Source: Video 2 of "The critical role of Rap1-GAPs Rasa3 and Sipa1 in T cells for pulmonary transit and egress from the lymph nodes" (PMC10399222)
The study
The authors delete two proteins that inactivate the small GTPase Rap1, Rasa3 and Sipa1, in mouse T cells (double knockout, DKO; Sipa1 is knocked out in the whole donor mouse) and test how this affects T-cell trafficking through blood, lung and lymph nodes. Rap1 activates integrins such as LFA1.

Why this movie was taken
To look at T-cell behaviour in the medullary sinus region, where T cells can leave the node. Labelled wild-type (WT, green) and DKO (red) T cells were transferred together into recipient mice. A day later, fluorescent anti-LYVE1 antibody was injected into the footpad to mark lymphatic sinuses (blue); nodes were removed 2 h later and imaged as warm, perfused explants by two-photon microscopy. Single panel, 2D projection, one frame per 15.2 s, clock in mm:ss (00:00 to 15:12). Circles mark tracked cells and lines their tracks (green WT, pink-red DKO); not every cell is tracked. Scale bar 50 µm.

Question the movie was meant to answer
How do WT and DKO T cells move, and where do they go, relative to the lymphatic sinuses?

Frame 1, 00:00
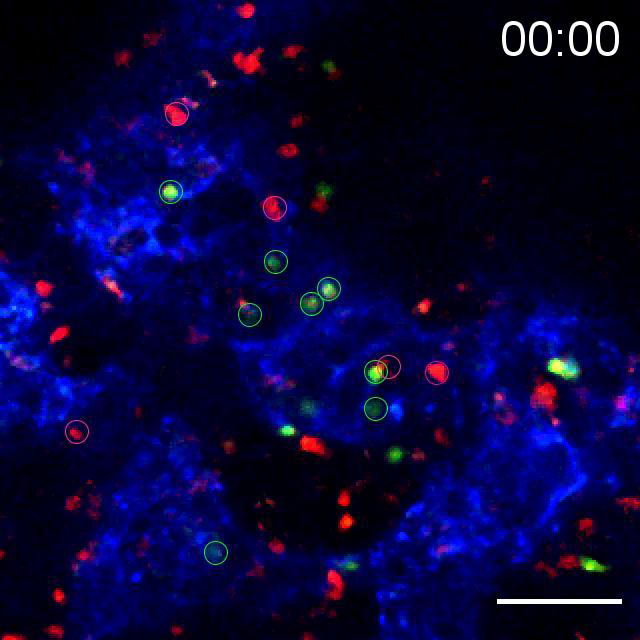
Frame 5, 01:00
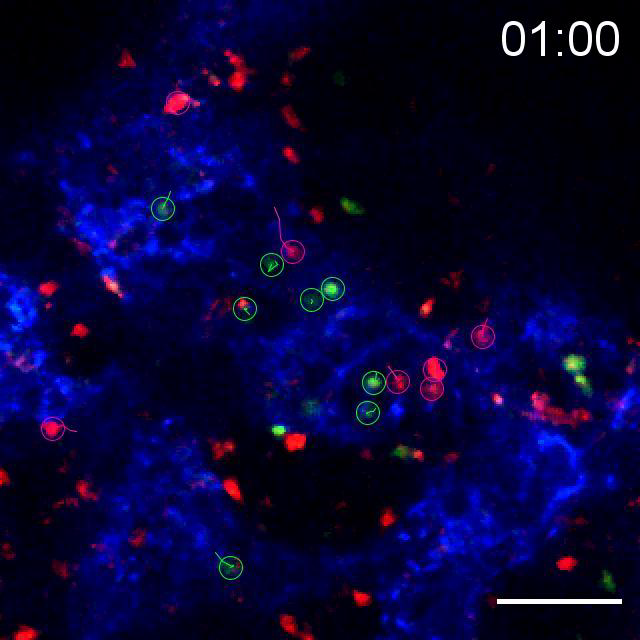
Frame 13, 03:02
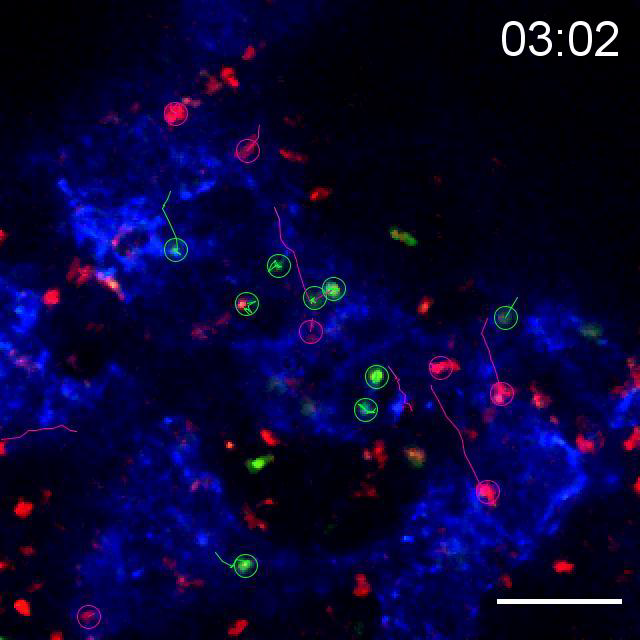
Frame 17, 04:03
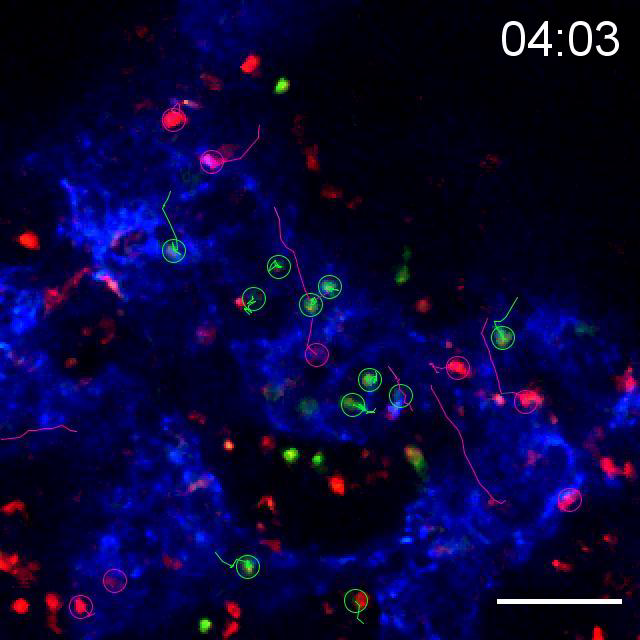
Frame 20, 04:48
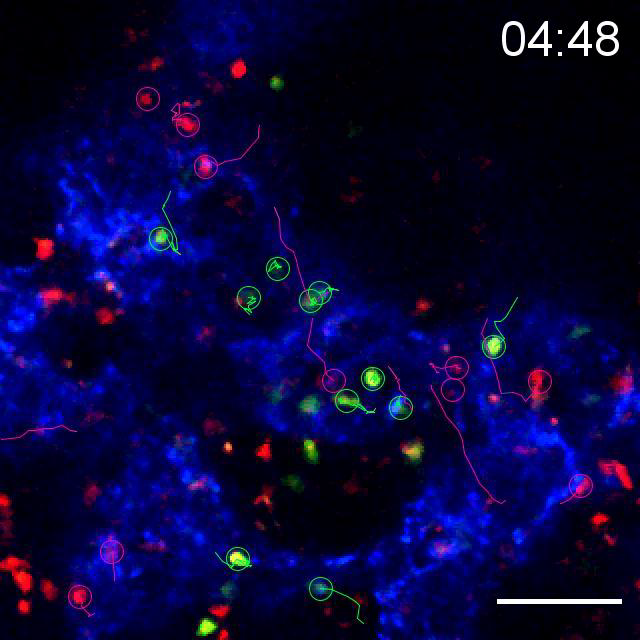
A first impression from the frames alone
Long parking is mainly a WT behaviour, opposite to simple over-adhesion of DKO cells. Seen: several WT cells stay within a few micrometres for most of the movie. They include the central touching pair, one or two cells in the second central group, the WT cell that stopped by about 05:04 on the upper-left patch, and a WT cell at the lower margin. Tracked DKO cells mostly keep moving, turning or leaving depth. Known: Rasa3 and Sipa1 inactivate Rap1, so their loss would be expected to favour LFA1 grip. Inference: extra Rap1-GTP may promote motility on sparse ligand, or DKO cells may lack a signal or position that lets WT cells settle. The WT pool may also simply include cells lodged at a local partner. Selective tracking could create the difference.

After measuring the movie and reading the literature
Normal T cells park; tracked mutants keep moving
In one field of one lymph node, 7 of 16 tracked normal T cells sat still for five minutes or more against 1 of 28 mutant track pieces, but most parked cells lie in one small strip and the paper already reports slow normal cells and mobile mutant cells from this movie.

In this one medullary field, tracked wild-type T cells park more than the Rap1-overactive double knockouts: 7 of 16 WT tracks stayed within 5 µm for at least 5 min against 1 of 28 DKO track pieces. Tissue drift of 3.6 µm was removed first.

What went against a strong claim comes first. DKO tracks are shorter. Among tracks long enough for a 5-min stay the count is 7/13 and 1/7, not significant; at 2.5 min it is 9/14 and 4/19, and at 1.5 min 11/16 and 4/24, which do differ. Tests that would settle the cause (LFA1 blockade, dye swap, more nodes, full 3D tracking, viability) cannot be run here.

Because the circled cells were chosen by hand, I also measured every coloured object. Over the whole field 34/107 green and 34/324 red observations were parked for 5 min, the same direction at every threshold. This measure recovers the visibly parked WT pair, and removing that pair leaves 26/95. Yet 24 of the 34 parked green observations sit in one central strip; outside it green is 10/66 and red 33/312. Four fixed red sites look like specks or a strand and not T cells; without them red falls to 10/295, but I chose that exclusion after looking. So the contrast is real in this field, and a local group of lodged WT cells remains a serious rival.

Some parked WT cells are live: one travelled and then settled, and one sat, then crawled to its neighbour. The never-moving pair could be non-motile. WT parking was as common outside as inside a crude 2D LYVE1 mask, so I cannot call it sinus-specific. The only other movie, in parenchyma, shows no robust difference, in line with the paper's near-equal speeds there.

The source paper already draws the main conclusion from this movie: most WT cells were slow and remained in sinuses, while DKO cells were faster and often returned to parenchyma. It argues that Rap1 activation promotes polarity and motility on ICAM1, but does not formally exclude adhesiveness in delayed egress. The nearest other paper opened shows that LFA1 and ICAM1 support return of innate-like lymphocytes from sinus to parenchyma, and that LFA1 blockade leaves many non-migratory on the sinus floor. That fits, but does not test, the Rap1 explanation. Only the dwell-time description is left as new, from one field. The observation holds; its novelty is low.

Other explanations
1. Local WT group, about 30%: cells lodged at one niche. For: 24 of 34 parked green observations are in one central strip, and outside it green 10/66 is close to red 33/312. Against: several tracked DKO cells crossed or skirted this strip without stopping, and blocks holding both colours still give 0.32 against 0.10; once red specks are dropped red falls to 10/295 overall.
2. Dead or non-motile green bodies, about 10%: the central pair never moves. Against: parked and moving green bodies have similar size (242, 221 px); others move before or after parking; without the pair 26/95 green remain parked.
3. Track choice and short DKO tracks leaving a two-plane projection, about 5% as the whole cause. For: the 5-min length-matched test loses significance. Against: 1.5 and 2.5 min matched windows still differ, and the unselected measure is about 3-fold.
4. Dye effect (CFSE, CMTMR), about 5%: not excluded here; in parenchyma speeds are similar.
5. Stable over-adhesion of DKO cells in this field: the sign is opposite, though the paper does not formally exclude adhesiveness in delayed egress.

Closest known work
PMC10399222 (source, opened): same movie, same conclusion; it reports speed and sinus position instead of dwell time.
PMC5017864 (nearest other paper, passages opened): LFA1/ICAM1 in return of innate-like lymphocytes from subcapsular sinus to parenchyma, LFA1 blockade leaves many non-migratory on the sinus floor, CD169 retains them. Differs in cell type, sinus, and no Rap1 gain.
PMC4865483 (passages opened): LFA1-dependent motility on stromal ICAM1; forced strong integrin activation inhibits migration; not sinuses.
PMC10452152, PMC4686857: search abstracts only.
Left as new: only the dwell-time description, in one field.

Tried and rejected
Plain blob linking gave 32 red and 30 green long dwellers; it mixes LYVE1-channel bleed, specks and identity swaps, so overlap persistence and re-extracted author tracks replaced it. A first ring filter failed; a percentile ring worked. Track choice as the sole cause was tested and not supported (and short windows in 36). Sinus-specific WT parking was not found. A field-wide unselected contrast was not upheld outside the central strip. Video S1 parking counts are threshold-dependent and contaminated by its overlay.

